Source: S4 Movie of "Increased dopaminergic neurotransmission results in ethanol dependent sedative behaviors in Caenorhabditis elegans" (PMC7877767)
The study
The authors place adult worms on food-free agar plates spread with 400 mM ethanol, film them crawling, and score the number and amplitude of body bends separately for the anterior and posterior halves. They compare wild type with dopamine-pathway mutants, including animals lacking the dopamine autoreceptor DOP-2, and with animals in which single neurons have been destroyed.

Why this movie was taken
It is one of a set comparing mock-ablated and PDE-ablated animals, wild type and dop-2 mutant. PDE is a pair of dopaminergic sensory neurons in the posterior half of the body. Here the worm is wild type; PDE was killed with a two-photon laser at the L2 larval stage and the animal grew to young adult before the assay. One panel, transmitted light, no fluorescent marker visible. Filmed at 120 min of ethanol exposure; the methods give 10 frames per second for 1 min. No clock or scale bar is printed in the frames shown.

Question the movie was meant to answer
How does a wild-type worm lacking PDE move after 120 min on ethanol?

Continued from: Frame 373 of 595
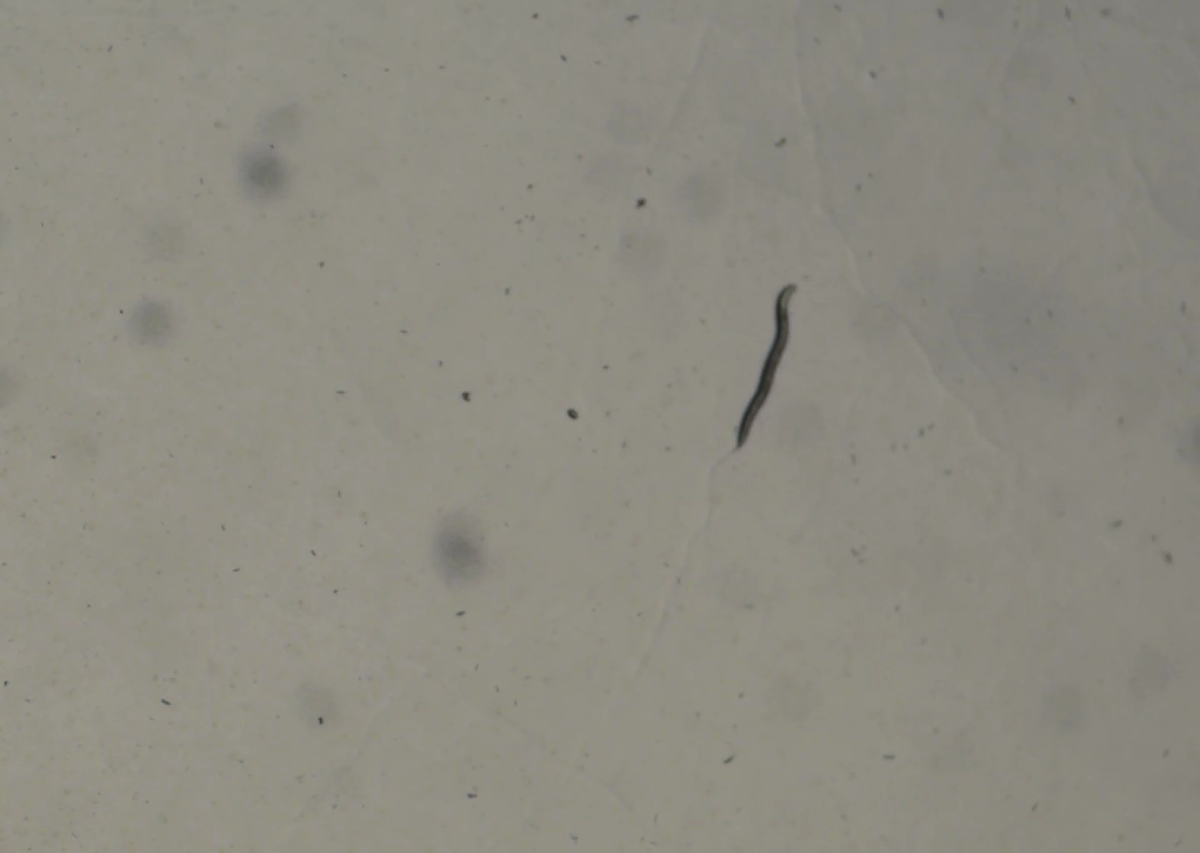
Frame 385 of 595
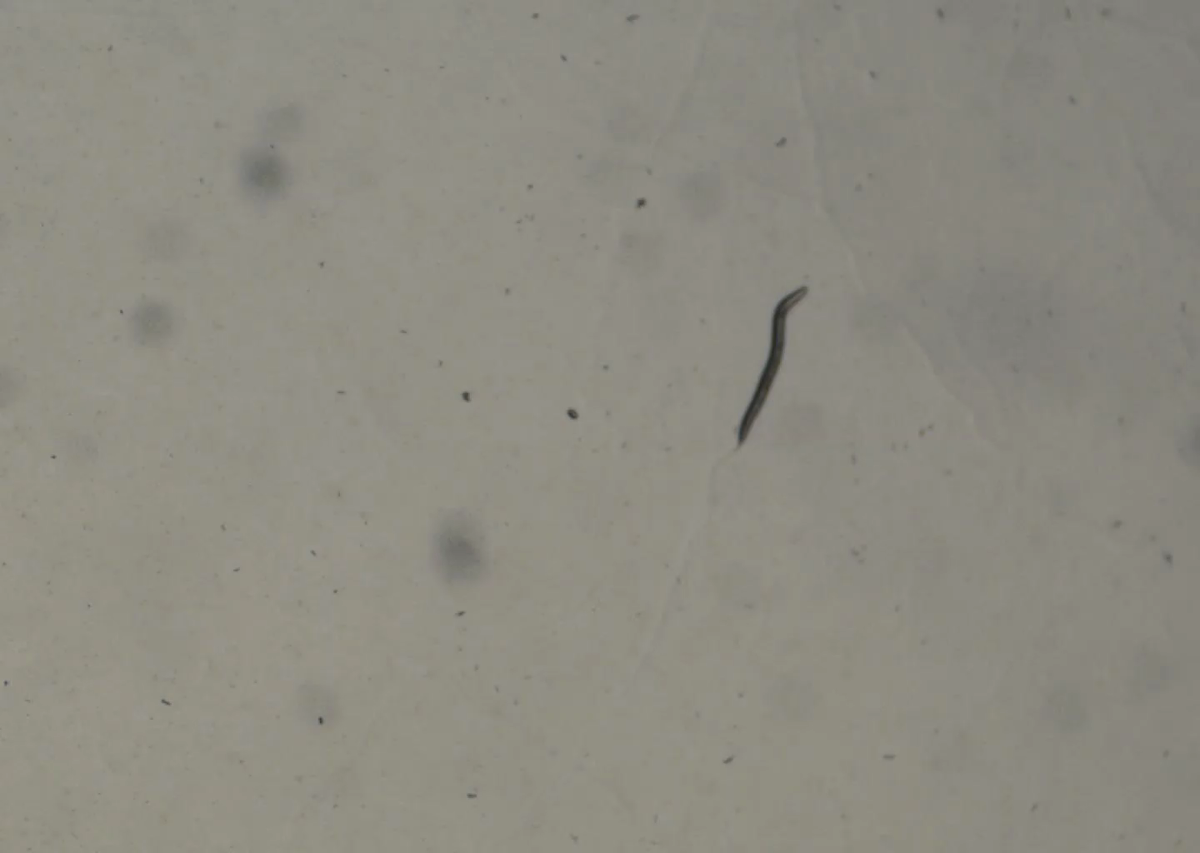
The worm passes its head bend back into the neck, but the posterior half stays almost straight and does little to drive it forward. Over the first 0.2 s the hook deepens. By 0.4 s the head tip has straightened, with the bend now just behind it, so the neck muscles that made the hook probably stay contracted while those nearer the tip relax. The head has not yet crossed to the other side.

The worm advances only about 0.02 body length, about 0.05 per second and its slowest pace so far. The neck bend moves backward over the agar by about twice as much, so slippage continues. The shallow midbody bend shifts back slightly without growing.

The posterior flattening therefore persists for now, but 0.4 s is only a fraction of a cycle of about 2 s. Whether this stronger neck bend reaches the posterior is the better test of a passing lapse, and it has not had time to arrive.

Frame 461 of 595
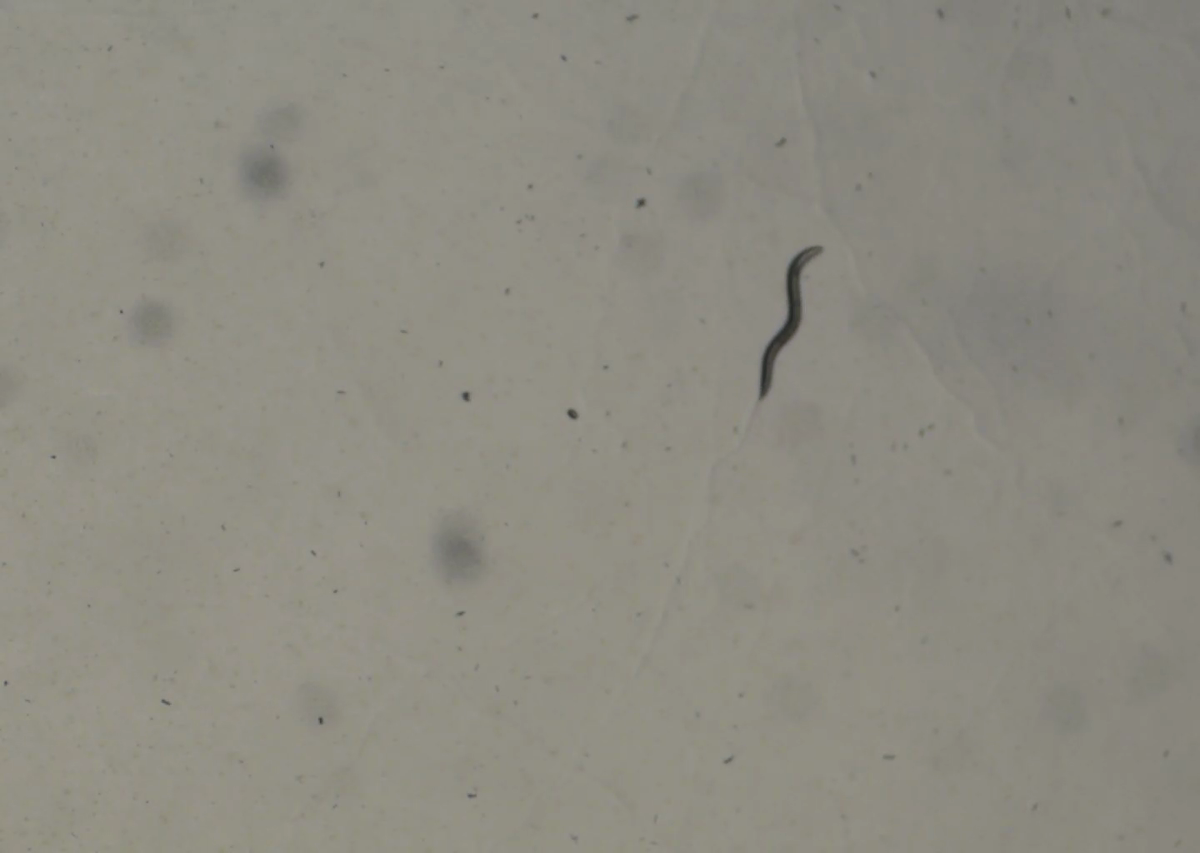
The worm's posterior half bends again, so the flattening was a passing lapse, as the last note left open. The first posterior bend does not come from the strong neck bend: the faint midbody bend moves back and deepens by about 0.9 s, then stays fixed on the agar as the body slides through it. Posterior motor neurons and muscle can therefore rebuild amplitude without PDE, rather than only passing on what reaches them. The stronger neck bend reaches midbody by about 1.3 s and the posterior by 2.3 s, and the opposite bend, made when the head crosses over and hooks by 1.1 s, follows into midbody.

After that deep hook the head swings back and holds the first side by 2.1–2.5 s. Measured between successive bends to the same side, this cycle takes 2.3 s, slightly longer than the 1.7–2.1 s seen before, mainly because the head renews its bend before crossing over. Ethanol acting on head circuits could do this, but so could ordinary variation.

The worm gains about 0.28 body length, 0.11 per second, recovering from its slowest pace. The neck bend at first slides backward over the agar further than the body advances. Later the bends slide back less than the body advances, so grip improves as the posterior regains curvature.

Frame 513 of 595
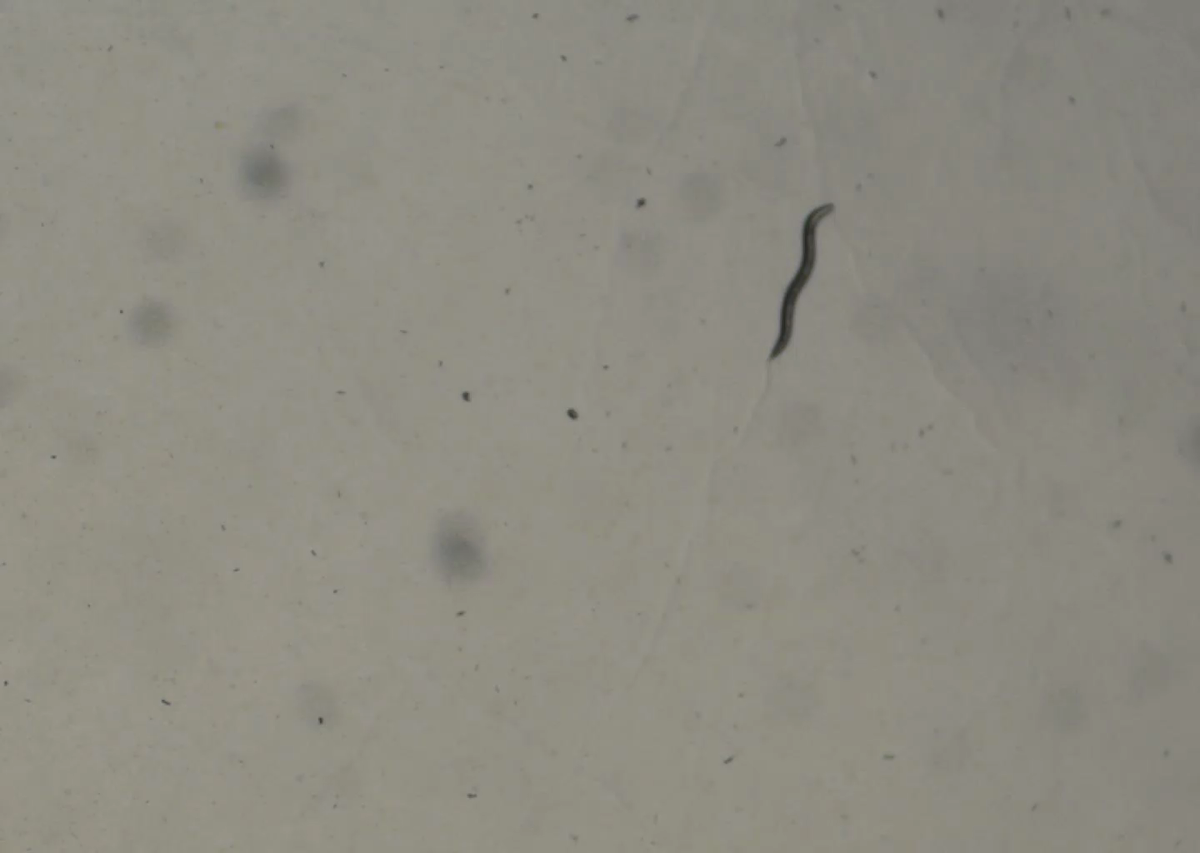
The worm's head circuit returns to its usual pace, making nearly a full cycle in 1.7 s, with successive bends to the same side 2.0 s apart, so the slightly longer cycle before it was not the start of progressive ethanol depression. The head crosses over almost at once, hooks by 0.6 s, crosses back by about 1.1 s and bends to the starting side again by 1.6 s.

The old posterior bend runs off the tail, the midbody bend replaces it there, and the neck bend follows into midbody. All three shifts run head to tail, so posterior motor neurons still receive and pass on the wave without PDE. The bend entering the posterior keeps its depth, while the midbody ends shallower than it began, so amplitude keeps varying from cycle to cycle.

The worm gains about 0.24 body length, 0.14 per second against 0.11 before. The bends still slide backward over the agar, but mostly by about half as far as the body advances. Faster progress thus comes with a quicker rhythm, deeper posterior bends and less slip together, and this stretch cannot separate their effects.

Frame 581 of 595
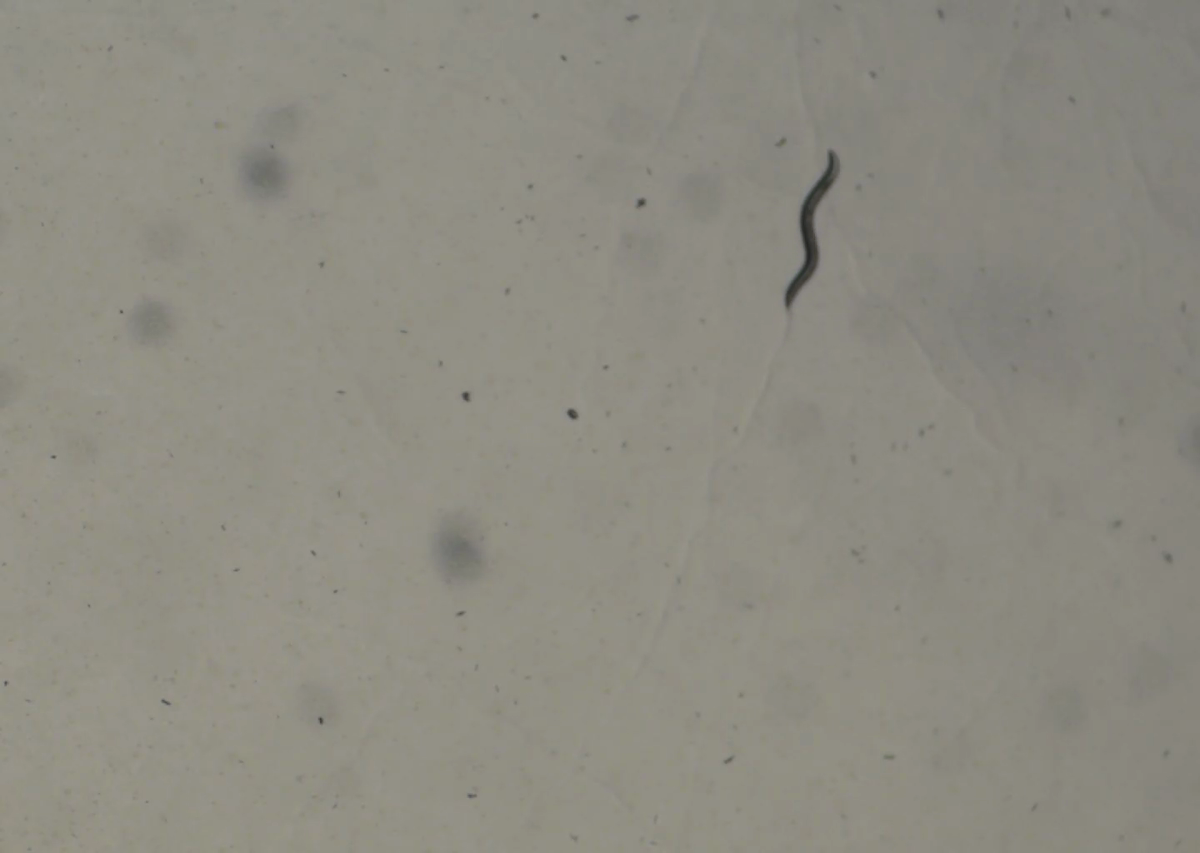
The worm slows as its posterior half flattens and speeds up when a deeper bend fills it. Its head circuit keeps its usual rhythm: the head crosses over almost at once, hooks deeply by 0.7 s, swings back by about 1.0–1.4 s and crosses again by 2 s, a cycle of about 2 s.

The posterior is nearly straight by 0.4–0.9 s, and the worm gains about 0.15 body length in the first 1.5 s. The bend from the deep hook then travels through neck and midbody, where it loses some depth, and deepens again as it enters the posterior. Over the last 0.8 s the worm gains about 0.14 body length, or 0.18 per second against 0.10 before. That travelling bend still slides backward over the agar slightly more than the body advances, but the bends in the neck and near the tail stay nearly fixed. These probably supply most of the grip.

Slippage thus seems to vary along the body and with bend depth rather than being a fixed limit. Deep posterior bends remain possible without PDE after 120 min on ethanol, but intermittently; whether PDE loss alters their frequency needs the mock-ablated comparison.

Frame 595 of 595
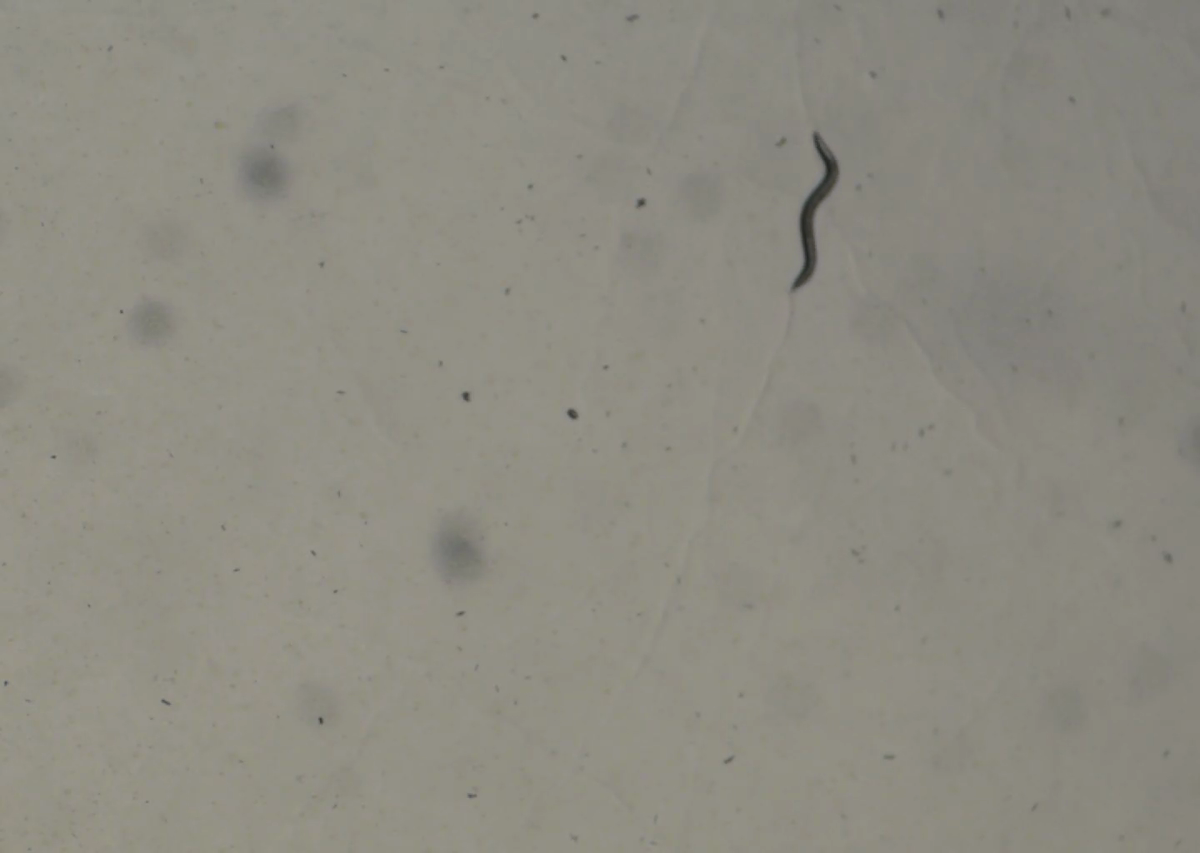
The worm crawls more efficiently in these last 0.5 s, as its body slides through bends that move over the agar less than it does. Its tail advances about 0.1 body length, or 0.22 per second, about twice its average and equal to its fastest earlier stretch. The posterior bend is deep and slides back only about half as far as the body advances, which supports the idea that grip, not head rhythm alone, sets its speed. The head has crossed to the opposite side and is hooking there, so the head circuit is already starting the next half-wave.

The motor circuit and posterior muscle can therefore still produce an effective whole-body wave without PDE after 120 min on ethanol. Over about 20 s of recording, this wild-type worm crawled forward without a reversal, with variable bend depth, losing posterior curvature at times and regaining it. PDE is thus not essential for posterior bending here. Whether its loss changes bend rate or amplitude requires the mock-ablated and *dop-2* comparisons.

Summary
The worm crawls by rhythmic head bending. Cholinergic motor neurons contract muscle on one side while GABAergic neurons relax the other, and stretch feedback is thought to pass each bend tailward. Each camera image is repeated three times, so the file holds about 199 images: about 20 s at the stated 10 per second, not a minute. If images were instead taken at a third of that rate, all rates below would be three times lower. On the 20 s scale this wild-type adult, lacking PDE and at 120 min on ethanol, moved forward in every image and covered 2.4 body lengths at about 0.12 per second, with little difference between the two halves (1.26 and 1.12). Progressive depression is not evident.

Head cycles averaged 1.9 s, mostly 1.7–2.1 s and once 2.3 s, close to the 0.47 Hz of untreated wild type off food [PMC7986531]. Bends reached the posterior repeatedly, but often slid backward over the agar. The midbody flattened near 8 s and recovered by 10 s. The posterior flattened near 12–13 s, rebuilt its bends from about 13.5 s, and flattened again briefly near 17.5–18.5 s. A deeper wave then filled it. Pace ranged from about 0.05 per second during the first posterior lapse to about 0.2 near 6 s and at the end.

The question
A wild-type worm lacking PDE crawls persistently forward after 120 min on ethanol, at a near-normal rhythm, with coordinated waves that reach its posterior half. Frames 129–185, 385–513 and 558–595 show bends passing tailward; frames 317–385 show posterior amplitude fading. PDE is not strictly required for posterior bending here.

The study's wild-type mock-ablated movie on ethanol looks similar: about 0.13 body length per second, a 2.3 s cycle, and posterior curvature 0.71 of anterior against 0.72 here. The mock-ablated *dop-2* worm, whose movie has no repeated images, is slower on the same assumption (about 0.045 per second, 2.7 s cycle), with a ratio of 0.58. The movie therefore gives no sign that losing PDE impairs a wild-type worm on ethanol. With one animal per condition, it cannot exclude modest changes in bend rate or amplitude, and it contains no ethanol-free period to show how much ethanol slows this animal.

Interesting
1. Speed followed bend depth. Across ten head cycles, speed correlated more strongly with anterior curvature (r about 0.8) than with cycle rate or posterior curvature (both about 0.5–0.6). The fastest stretches (161–185, 581–595) had deep bends and little slip. Ethanol may slow worms mainly by making bends too shallow to push. Moderate confidence from few cycles. Test by tracking curvature and slip per cycle across ethanol doses and agar stiffness.

2. Posterior amplitude failed intermittently while the head kept cycling (about 370–385 and 526–556), then rebuilt from a faint midbody bend before the strong neck bend arrived (385–412). The posterior may amplify the wave rather than only relay it. The posterior half was about this flat in roughly 8% of images here and 12% in the mock-ablated worm, so lapses need not reflect PDE loss. Their cause is a guess. Test by calcium imaging of posterior motor neurons and muscle, with and without ethanol and PDE.

3. No reversal appeared in about 20 s, and the track is nearly straight. Worms cut their turning about 15 min after leaving food [PMC4358340], so this may be dispersal rather than an ethanol effect. Low confidence, since the recording is short. Test by scoring reversals over longer recordings on food-free plates with and without ethanol, in ablated and mock-ablated worms.

